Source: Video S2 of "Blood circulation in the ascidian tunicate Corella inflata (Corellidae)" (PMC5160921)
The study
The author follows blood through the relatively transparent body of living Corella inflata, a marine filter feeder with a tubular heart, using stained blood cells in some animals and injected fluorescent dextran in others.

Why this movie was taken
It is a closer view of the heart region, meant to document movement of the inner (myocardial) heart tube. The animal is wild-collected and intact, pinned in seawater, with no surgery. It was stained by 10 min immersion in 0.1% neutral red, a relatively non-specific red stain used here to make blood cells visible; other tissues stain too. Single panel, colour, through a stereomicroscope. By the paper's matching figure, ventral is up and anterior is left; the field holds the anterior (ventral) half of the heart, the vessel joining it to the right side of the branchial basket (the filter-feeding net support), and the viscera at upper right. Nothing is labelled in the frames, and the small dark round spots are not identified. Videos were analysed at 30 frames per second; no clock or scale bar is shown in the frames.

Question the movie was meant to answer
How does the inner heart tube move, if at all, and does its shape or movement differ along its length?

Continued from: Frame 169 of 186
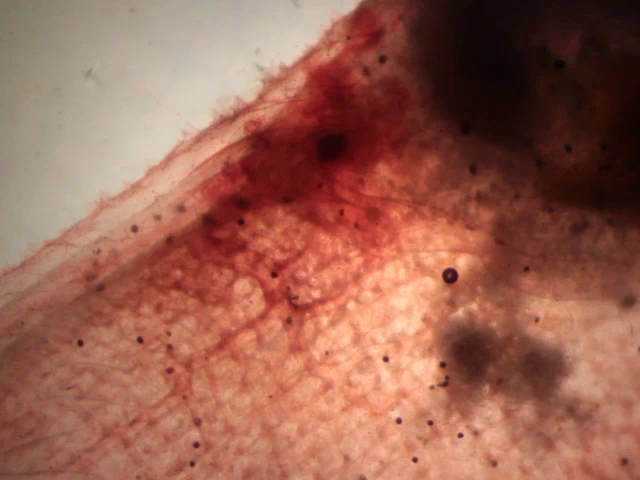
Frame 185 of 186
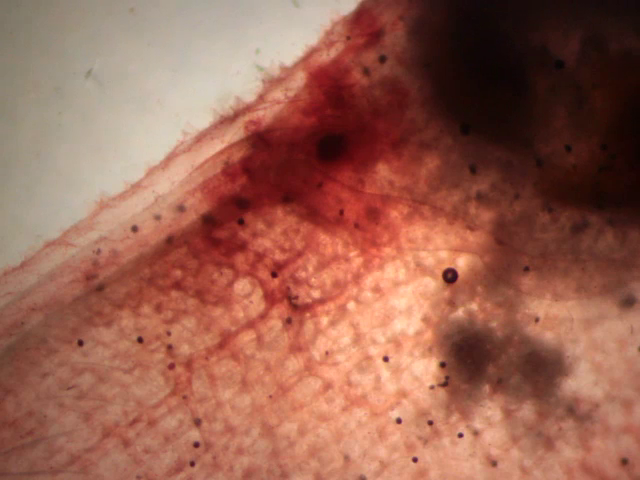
The anterior inner heart tube is relaxing and lengthening after its fourth contraction. Its end is shortest about 0.1 s in, as the steep crease disappears and the slanting folds become close strands. These merge into one smooth line toward the viscera, and the end then slides back toward the branchial vessel without quite reaching its resting place. Faint stained texture in the tube drifts anteriorly, as in earlier refilling phases, probably including blood cells. In the last tenth of a second or so a fifth contraction enters at the far posterior end beneath the viscera.

For the movie's question, the inner tube moves in every part and differently along its length. A dent travels through the posterior stretch and the waist closes. The next stretch bows ventrally and falls back; the anterior end creases obliquely and shortens. Each wave runs toward the branchial vessel. The dark bodies on the waist wall follow a small closed path every beat, inward, anteriorly and back, so the myocardium there returns to the same place. Twisting of the anterior end is likely from its slanting folds, but no mark there could be followed around the tube.

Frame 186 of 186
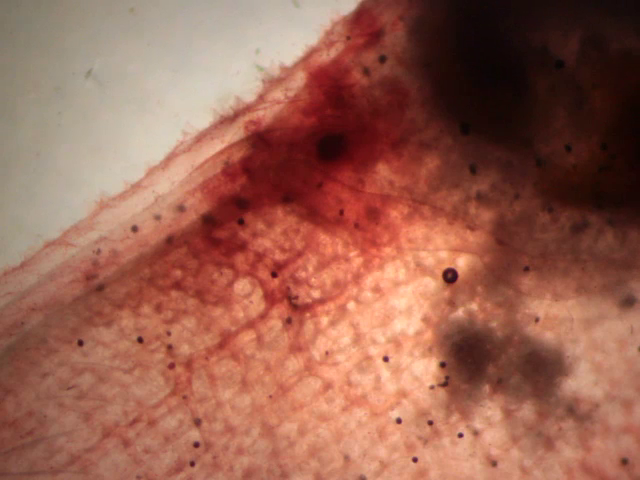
The inner heart tube changes little in this last thirtieth of a second, but the movie does not end with the whole heart at rest. The waist and the stretch anterior to it hold their smooth relaxed outline, and the anterior end is still slightly short of full extension. At the far posterior end beneath the viscera, the dorsal wall is already drawn ventrally by the fifth contraction.

Recovery at one end and contraction at the other is how each earlier beat began, so the rhythm of roughly 1.5 s and the direction toward the branchial vessel are still holding. Nothing suggests the slowing that might precede a reversal. Tunicate hearts generally keep one direction for much longer than six seconds, so a single direction over four beats says little about how often this heart reverses.

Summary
The *Corella* heart is a thin myocardial tube inside a pericardium. In tunicates generally, waves of contraction along this tube push blood without valves and periodically reverse. Over 6.2 s (assuming 30 frames per second), four complete waves crossed the visible tube, about 1.5 s apart (roughly 40 per minute), and a fifth was entering at the end. Every wave ran from the posterior stretch beneath the viscera toward the branchial vessel, without reversal, taking about 1 s. In each, a dent in the dorsal wall travelled anteriorly to a narrow waist, which closed to less than half its resting width (from about 0.4, 1.9, 3.4 and 5.0 s) and held for about 0.4 s while the stretch ahead bowed ventrally. The waist then released, an oblique crease formed near the anterior end (near 0.9, 2.4, 3.8 and 5.4 s), and the tube's end withdrew by about half a tube width before sliding back. A new wave entered posteriorly as, or soon after, the anterior end began to recover. During refilling, faint stained texture inside the tube drifted anteriorly in all four beats, probably including blood cells, but single cells could not be followed securely.

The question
Yes: the inner tube moves, and its movement differs along its length. Posteriorly, the dorsal wall is drawn in as a travelling dent (frames 1–12, 49–58, 97–104, 138–149). At the waist both walls converge (frames 13–25, 58–70, 102–114, 149–161), and two dark bodies on the ventral wall trace a small closed path each beat: inward, slightly anterior, and back. Anterior to the waist, the tube swings or bulges ventrally and then falls back. The anterior end creases obliquely, closes toward its tip, and shortens (frames 27–36, 73–82, 116–126, 163–173). Neighbouring fixed spots stay still, so these are heart movements. The common slant of the crease and of the band sweeping toward it supports wringing, but rotation is unproven: no mark could be followed around the tube, and buckling of a shortening wall could look similar. Only part of the heart is in view. The study's whole-animal movie of stained blood also shows regular waves running toward the branchial vessels.

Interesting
1. The wave does not advance evenly. It crosses the posterior stretch steadily, lingers at the waist while the stretch ahead distends, and then moves on quickly. The timing is clear; whether the waist meters blood into a compliant segment, or fibre angle and raphe position change there, is a guess. Pressure or dye flow recorded with wall motion, before and after a reversal, could test this.

2. The anterior end shortens by about half a tube width every beat and re-extends more slowly. The movement is certain and lies within the dense stain, most of which is fixed tissue or lodged cells that hardly change. Actin staining for fibre direction, and wall-bound beads, could show whether shortening comes with rotation.

3. A small stained body in the basket region moves ventrally and posteriorly along a smooth curve throughout, while neighbouring spots stay fixed, and its speed shows no pulse at the heartbeat. Cilia carrying a particle would fit better than heart-driven flow, but a creeping cell is possible. Refocusing to find its depth would help separate these.

